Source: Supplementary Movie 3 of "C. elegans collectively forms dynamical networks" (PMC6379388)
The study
The authors grow very large numbers of C. elegans on dog food agar medium, film how the crowded worms behave together on surfaces, vary outside conditions (substrate, humidity, worm density) and worm motility (mutants, optogenetics), and compare the worms with an agent-based model.

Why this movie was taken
It is the wild-type part of the humidity experiment. Dauer-stage worms grown on dog food agar on an NGM plate had climbed onto the inner surface of the plastic lid, which is imaged from above at low magnification (0.5x objective). The plate was held at 23 °C for 5 min before imaging; its bottom was then heated to 26 °C at about 1 °C per min, so that water evaporated from the agar and gradually raised the humidity inside. No fluorescent marker is described for these worms. The object at the centre is a lump of dog food on the agar, not on the lid. Single panel; recorded at 1 frame per s; printed clock 0.0 to 42.5 min; scale bar 2 mm; played 100 times faster than real time.

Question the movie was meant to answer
Does the arrangement of crowded wild-type worms on the lid depend on the surrounding humidity, and if so, how?

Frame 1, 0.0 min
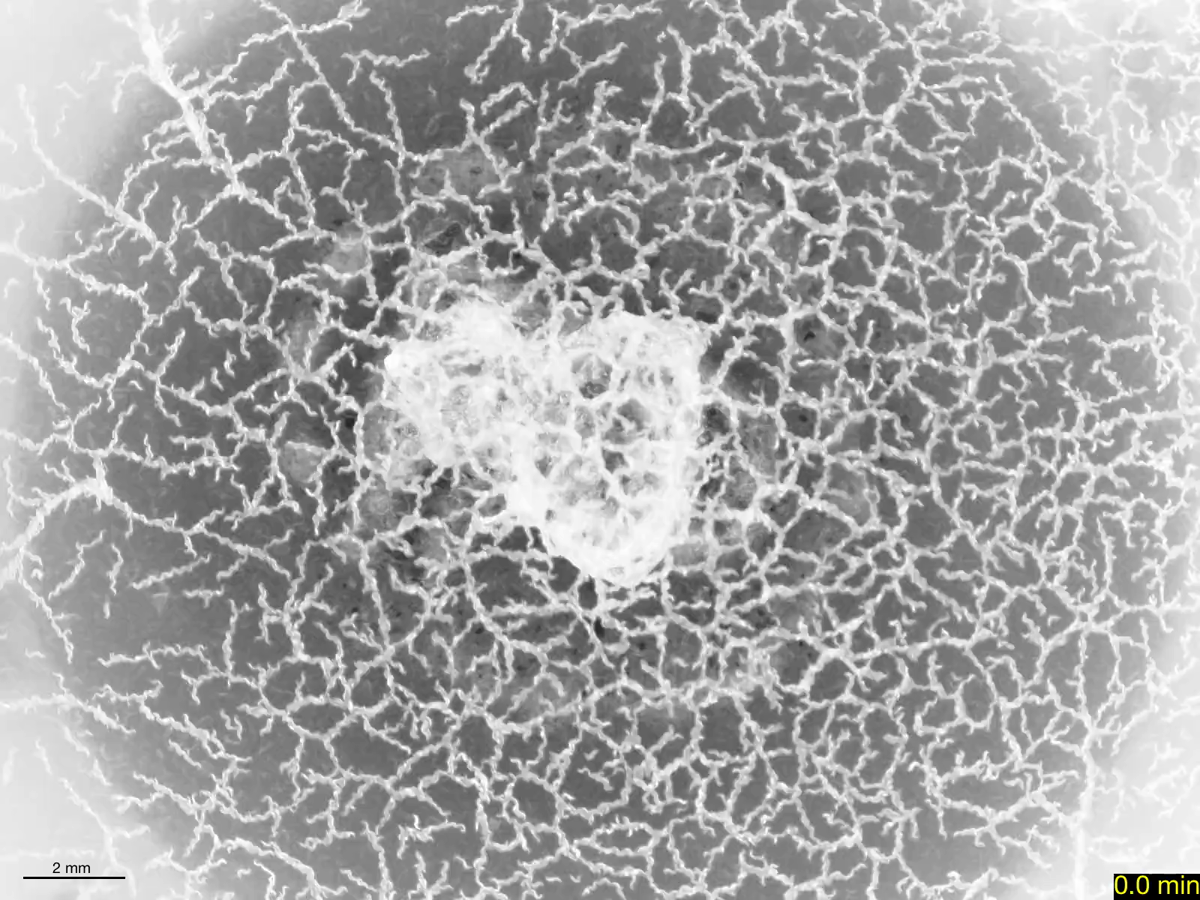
Thousands of dauer larvae, the stress-resistant, non-feeding stage that disperses when C. elegans is crowded or starved, have left the food and gathered on the plastic lid, where they are joined into a connected network. Each dauer is roughly 0.4 mm long and about 20 µm wide, so strands around 0.2 mm across must hold several worms side by side, and their kinked outlines and short side twigs fit undulating bodies bundled together with some ends projecting. The strands meet at junctions and enclose nearly worm-free compartments, mostly about 1 mm across. Many branches still end freely, and the mesh is more open, with longer strands, on one flank. The dog food lump lies below on the agar, so its brightness is not a lid aggregate.

A worm on a surface carries a thin water film. When two worms touch, their films merge and surface tension holds them together, while undulation lets them slide along, join or leave a bundle. Capillary attraction probably maintains these strands, although attraction to neighbours through oxygen or chemical sensing could contribute. Warming the agar will humidify the air and may thicken those films, testing whether moisture sets the network's arrangement; the accompanying warmth could also alter motility. A single frame cannot show how fast worms exchange between strands.

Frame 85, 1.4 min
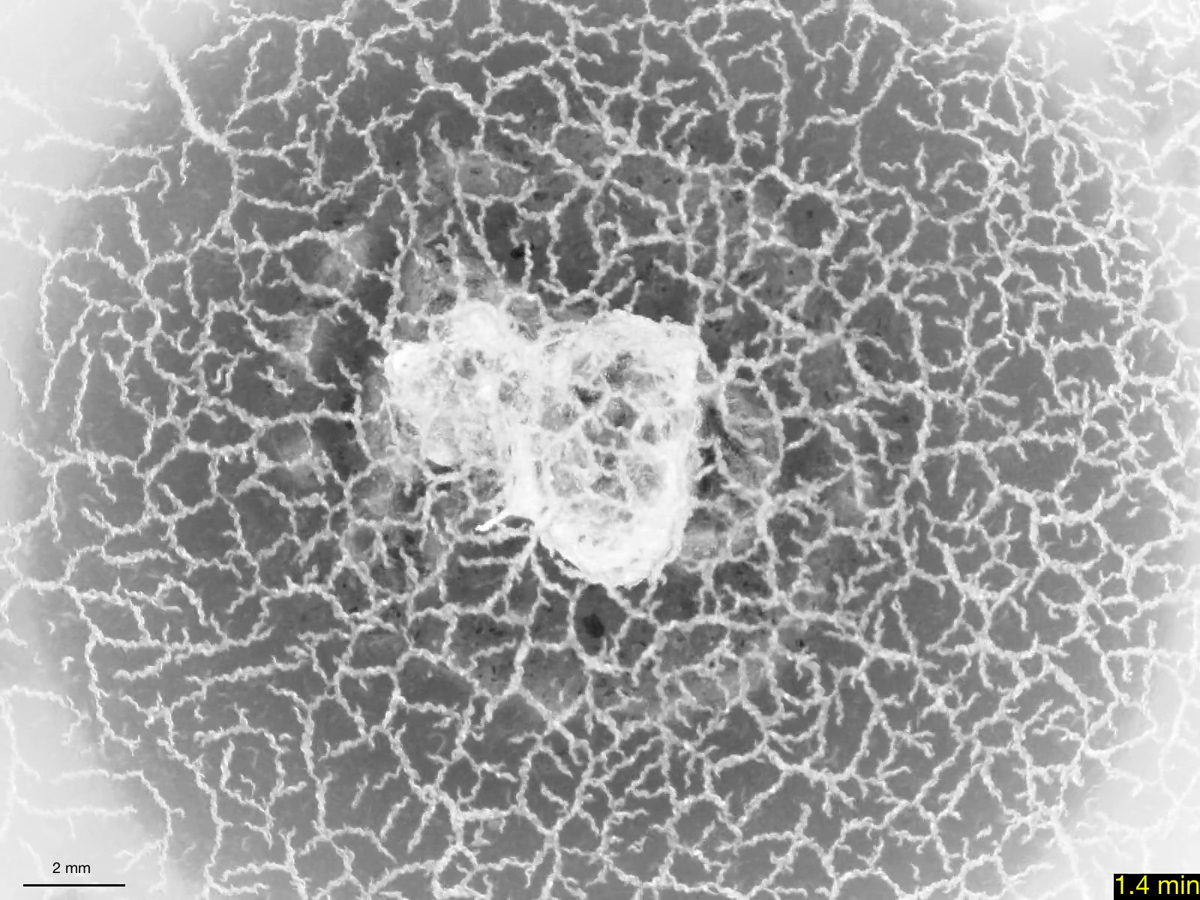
The dauers keep the network while continually rebuilding it. Over 1.4 min worms join, part and rejoin bundles, so that most compartments cannot be matched to earlier ones and many neighbours have changed within about 15 s. Worms on other surfaces crawl roughly 0.1 mm or more per second, enough to cross a 1 mm compartment in that time, so ordinary crawling can explain this turnover. The network is therefore a dynamic state: capillary adhesion probably holds touching worms together, while undulation and turning pull bundles apart and bring free ends to new partners.

The sparse flank has gained cross-links, and several long, loose strands there have given way to closed compartments, making the mesh more even across the lid. Beside the food, some compartments look modestly larger, probably where strands broke and neighbouring spaces merged. Warming may have only begun to moisten the air, so this redistribution could be humidity-driven or spontaneous; a sustained trend would favour humidity.

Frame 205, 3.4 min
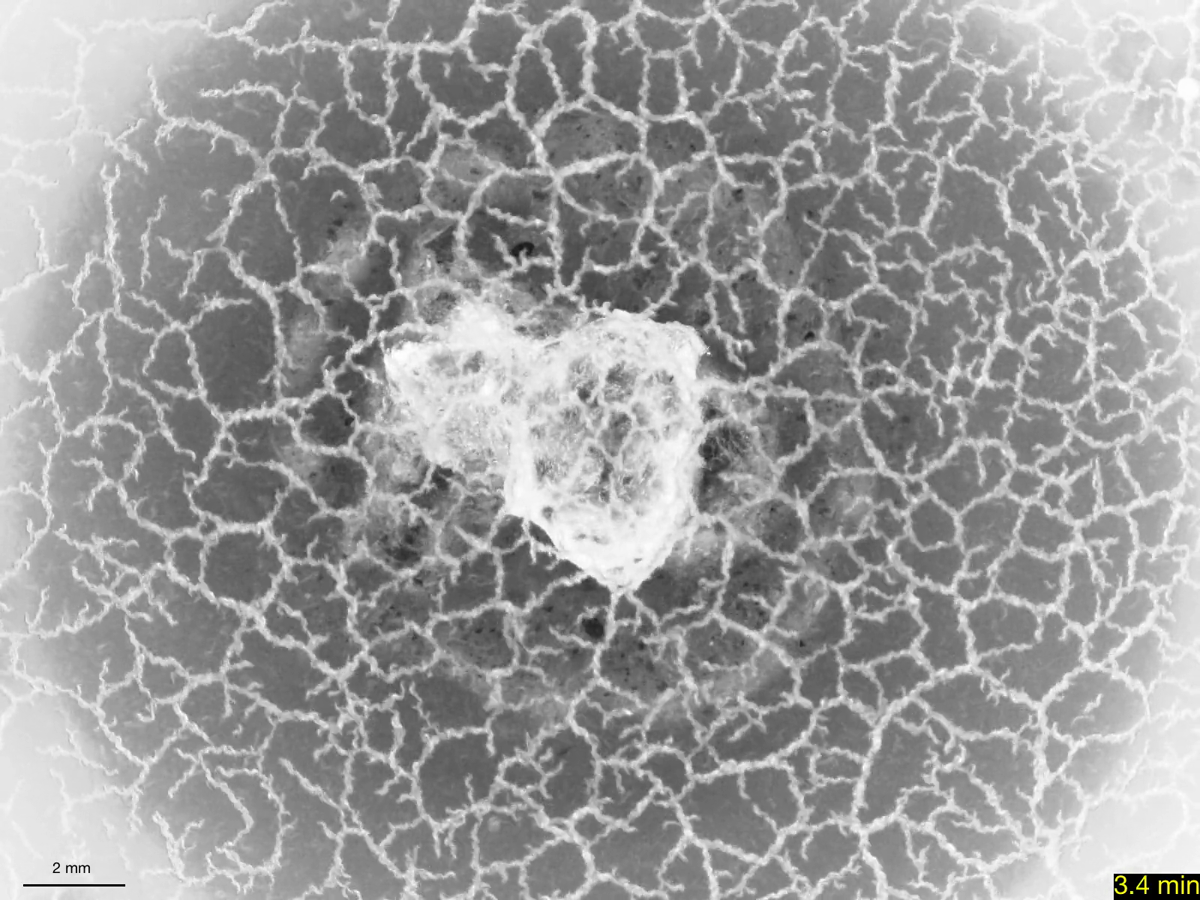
The dauers begin to coarsen their network, but gently and unevenly. Over two minutes total strand length falls by about a tenth, junctions fall somewhat more and free-ending twigs by about a fifth, as worms link bundles into closed loops. Compartments on the once-sparse flank have grown to a typical 1.3 mm, with a few near 2 mm, while those opposite still measure about 0.9-1 mm. Strands are barely thicker than before. The worms keep rearranging, yet the pattern changes slightly less over 15 s than it did at first, a hint that contacts are starting to last longer. Worm numbers cannot be counted here, so some loss to unseen areas remains possible.

Moister air could explain this. It probably slows drying of the worms' water films, so capillary attraction holds contacts longer, letting touching bundles zip together and stray worms be drawn in. At the stated rate the plate bottom would be near 26 °C by now, however, so warmth-altered crawling or turning could also contribute.

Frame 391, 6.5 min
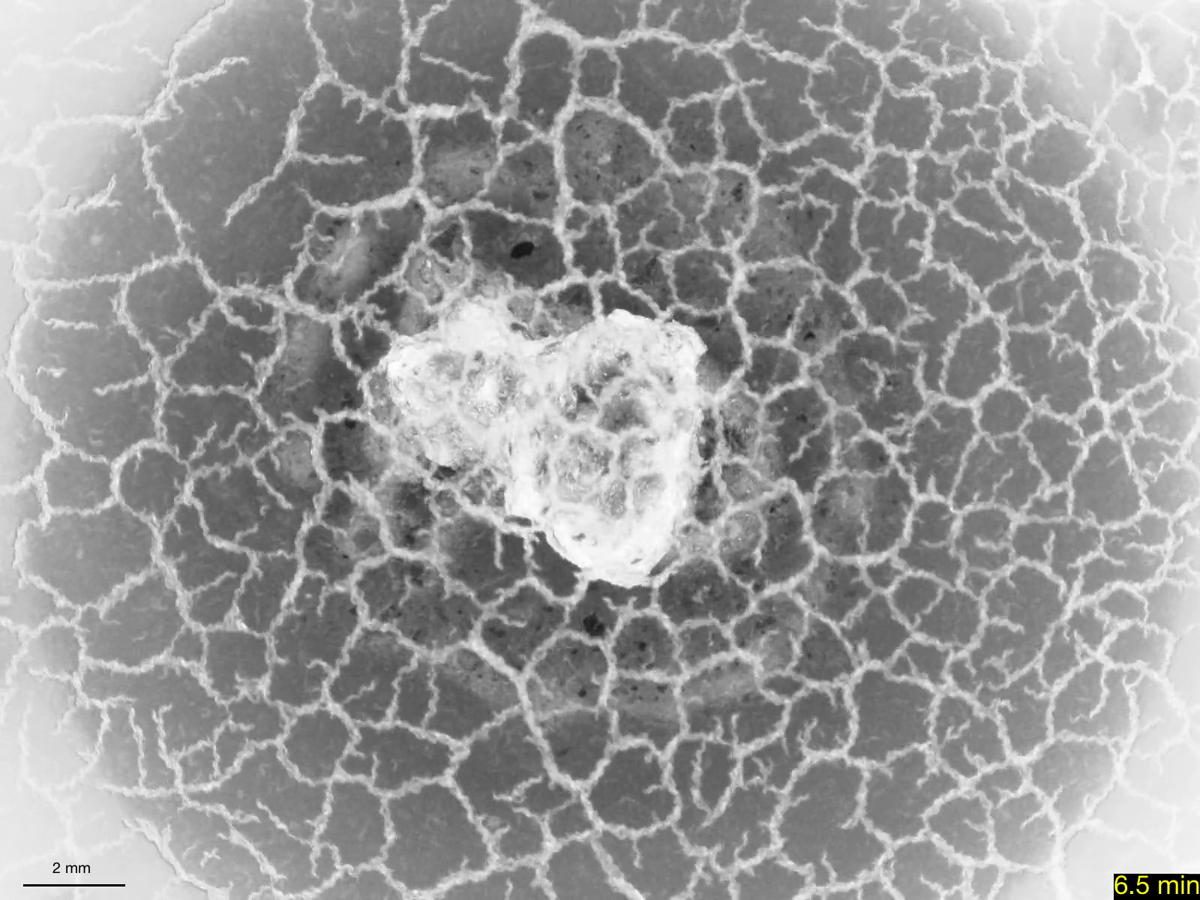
The dauers keep coarsening their network while rebuilding it, and the change now reaches the side opposite the open flank. The typical closed compartment has grown from about 1.0 to 1.3 mm, many are rounder and 1.5-2 mm across, and their borders are smoother and more continuous. On the once-sparse flank, bundles have withdrawn to leave open spaces over 3 mm wide, with a few long branches ending freely inside. Many twigs still project into compartments elsewhere.

Rounder outlines suggest that worms slide along shared bundles and straighten kinks, with capillary attraction acting rather like line tension: a branch that meets a wall zips into it, and when a wall breaks, its worms are probably absorbed by the neighbouring strands. Strands also hold their places longer between moments 15 s apart than at the start, as longer-lasting contacts would predict.

If heating followed the stated rate, the plate bottom reached 26 °C near 3 min, yet the change continued. Slowly accumulating moisture fits this, although the lid may also warm with a delay. The newly sharp-edged pale zone at the periphery might be condensation, but lighting could produce it too.

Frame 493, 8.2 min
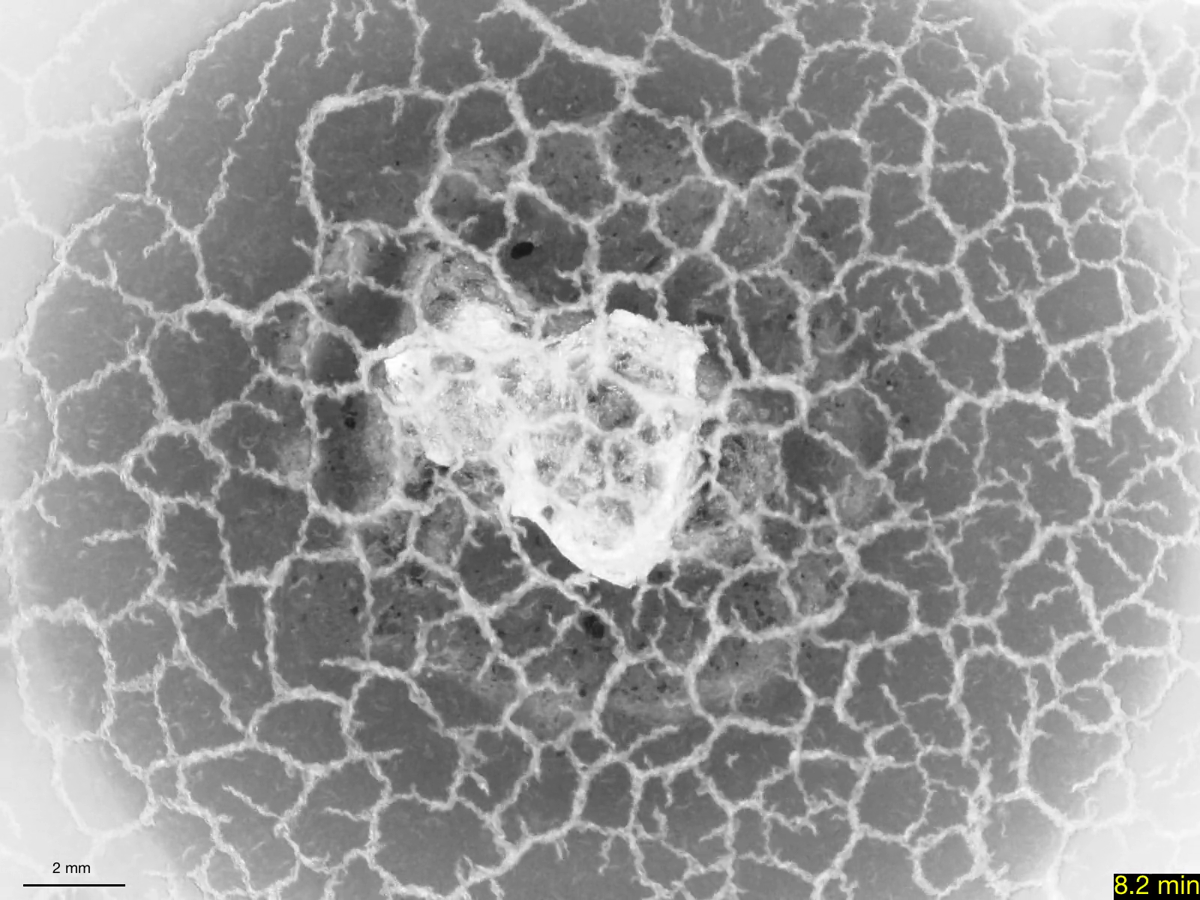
The dauers continue to coarsen their network gradually, against constant local rebuilding. Many compartments now span about 1.5-2 mm and several exceed 2 mm, including closed loops beside the open flank and on the opposite side, where smaller ones were common. Short twigs still project into them, so worms keep probing or peeling away from bundles as others merge.

Coarsening is not simply loss of walls: in the open flank, where branches had ended freely, worms now form a strand several millimetres long that divides the space. Free ends that meet probably adhere and pull into a continuous bundle, while motility keeps making new ends. Mesh size may therefore reflect a balance between walls lost and walls formed, with moister films favouring longer-lasting contacts.

Shifting loops over the food remain nearer 1 mm. These worms may be on the lid or on the lump itself, so their spacing is not a clean humidity readout.

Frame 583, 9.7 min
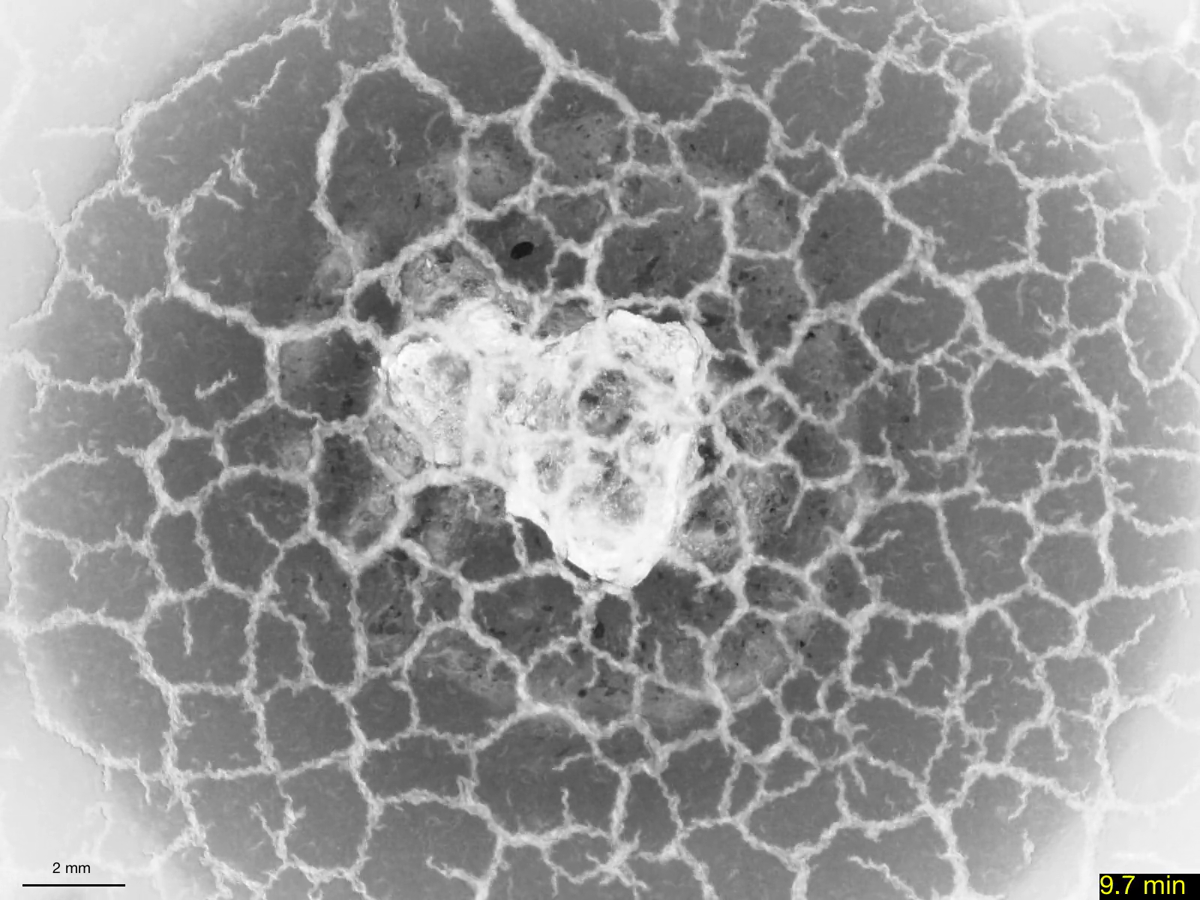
The dauers keep coarsening their network, and bundles are now thickening visibly: several strands around the food and along the open flank reach about 0.3 mm across, wide enough for roughly a dozen bodies side by side. Closed compartments near or above 2 mm are commonest along the open flank, whereas on the opposite side most are still about 1.4 mm and clusters near 1 mm persist, so the worms have not settled on one mesh size.

In the open flank, the long strand that had divided the space broke up, leaving short branched fragments, while a bordering bundle grew thick and continuous. Probably thin strands fail when a few worms crawl out, whereas thick ones share more wet contacts and capture passing worms, so large bundles grow at the expense of small ones. Moister films would favour this.

Strands now visibly run from the surrounding mesh across the food's outline and rearrange with it, so those loops are probably mostly on the lid, contrary to my earlier uncertainty.

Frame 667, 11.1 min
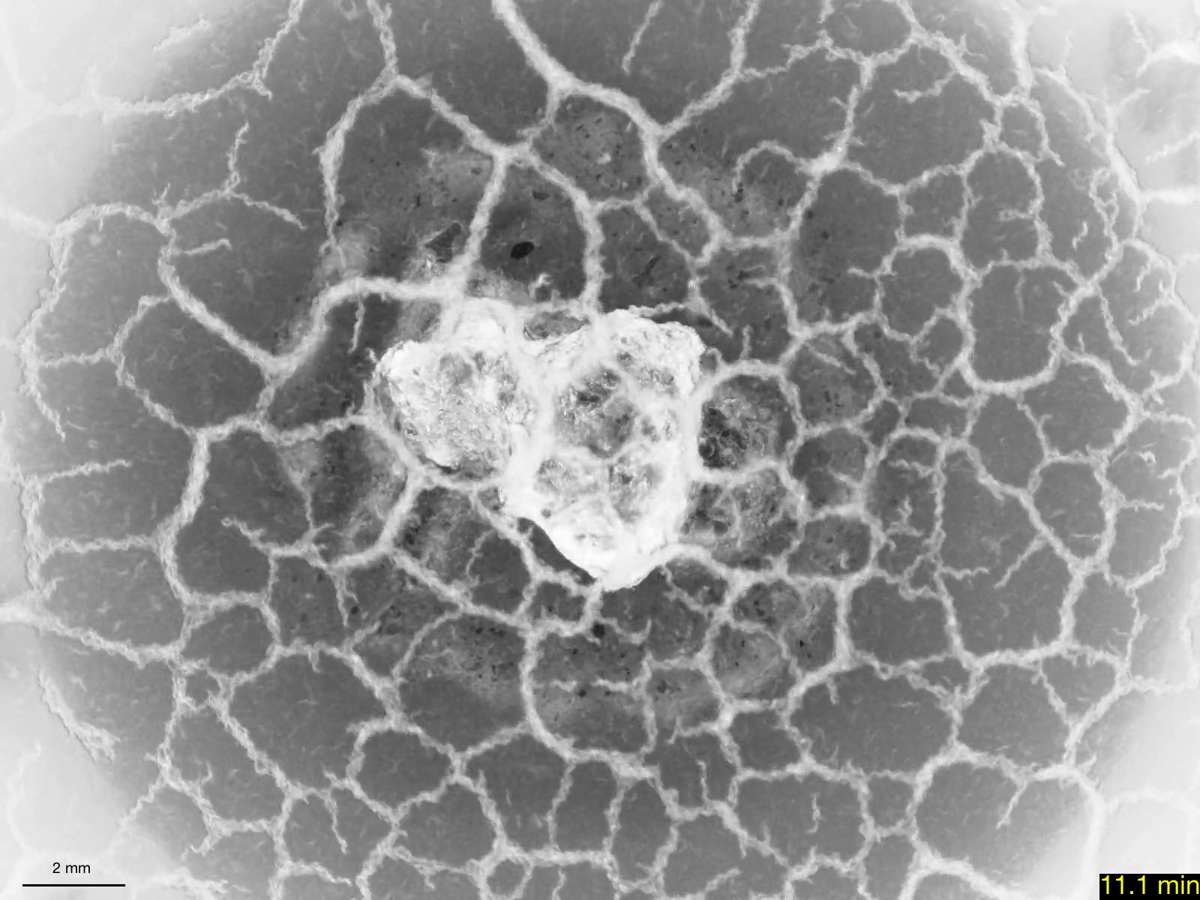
The dauers' network coarsens further, mainly around the food and on the open flank, where small compartments merge into spaces 2-3 mm long. Beside the food, the walls of several small compartments disappear within about 30 s. Within another 15 s or so, worms form two thick bundles running toward the lump, and these shift but remain. Some heavy bundles persist throughout, and a round compartment against the food's opposite edge can be followed for about 50 s. Early in the movie most compartments were unrecognisable within minutes and many neighbours changed within 15 s, so local contacts probably now last longer, as thicker water films would predict.

Thickness does not make bundles permanent: one heavy strand in the open flank loses its lower connection and tapers to a free end, while another bends into a V, probably pulled by branches at its junctions. Away from the food, finer walls still turn over and compartments of 1-1.5 mm remain. That unevenness could reflect local moisture or worm density.

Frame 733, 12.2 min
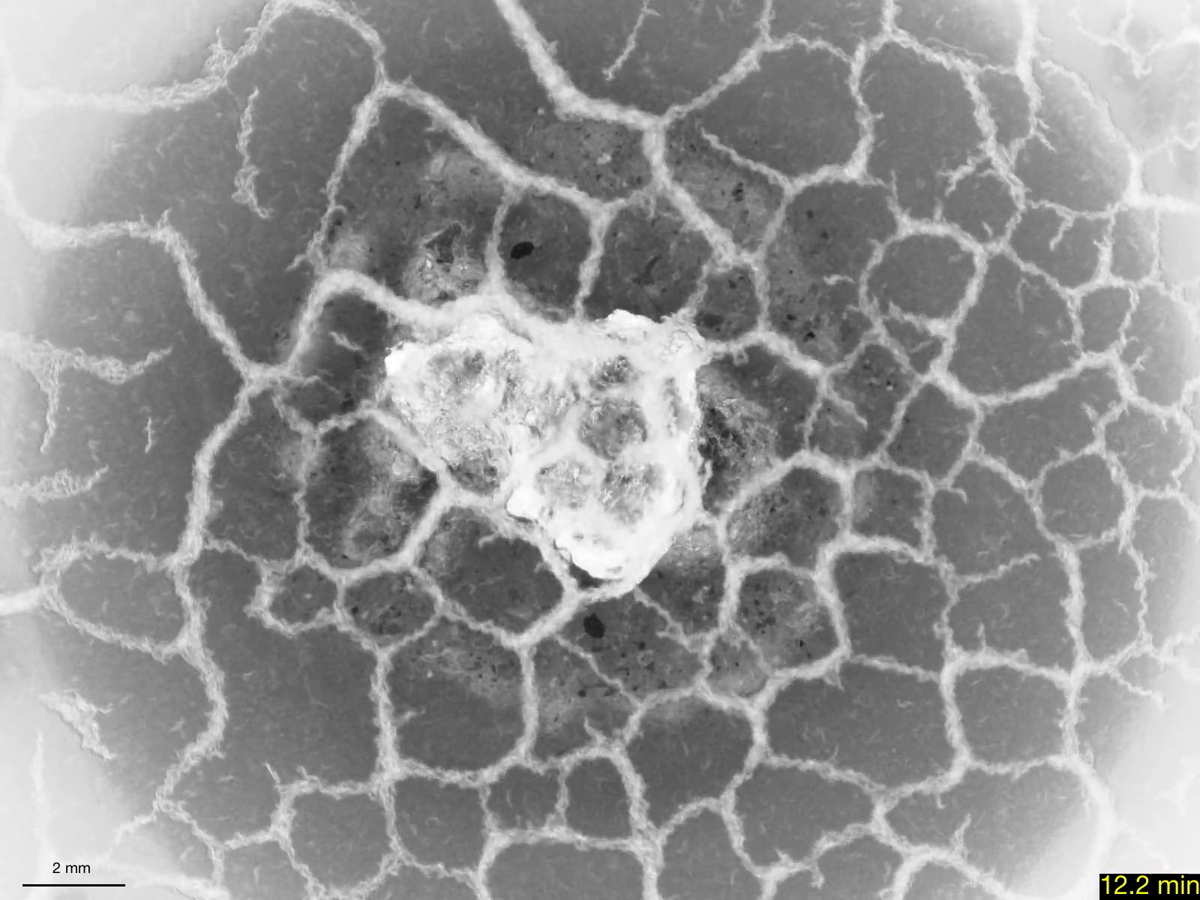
The dauers coarsen the network further, and the change now reaches the side opposite the open flank and the region below the food. Groups of 1-1.5 mm compartments there give way to many about 2-2.5 mm wide, although clusters of smaller ones survive. In the open flank, side branches shorten or become isolated fragments, while worms link the tip of the V-shaped bundle to the strand beyond it, making one heavy, continuous boundary. Worms probably drain from poorly connected branches into bundles offering more wet contacts.

Walls also form. Below the food, a free-ending twig lengthens over about 30 s until it meets a bundle opposite and becomes a thin dividing strand, which persists. Loss must therefore outpace formation for mesh size to rise, consistent with longer-lasting capillary contacts.

Of the two bundles toward the food that I described as remaining, one has thinned markedly as a neighbouring bundle took over, so thick bundles still exchange worms.

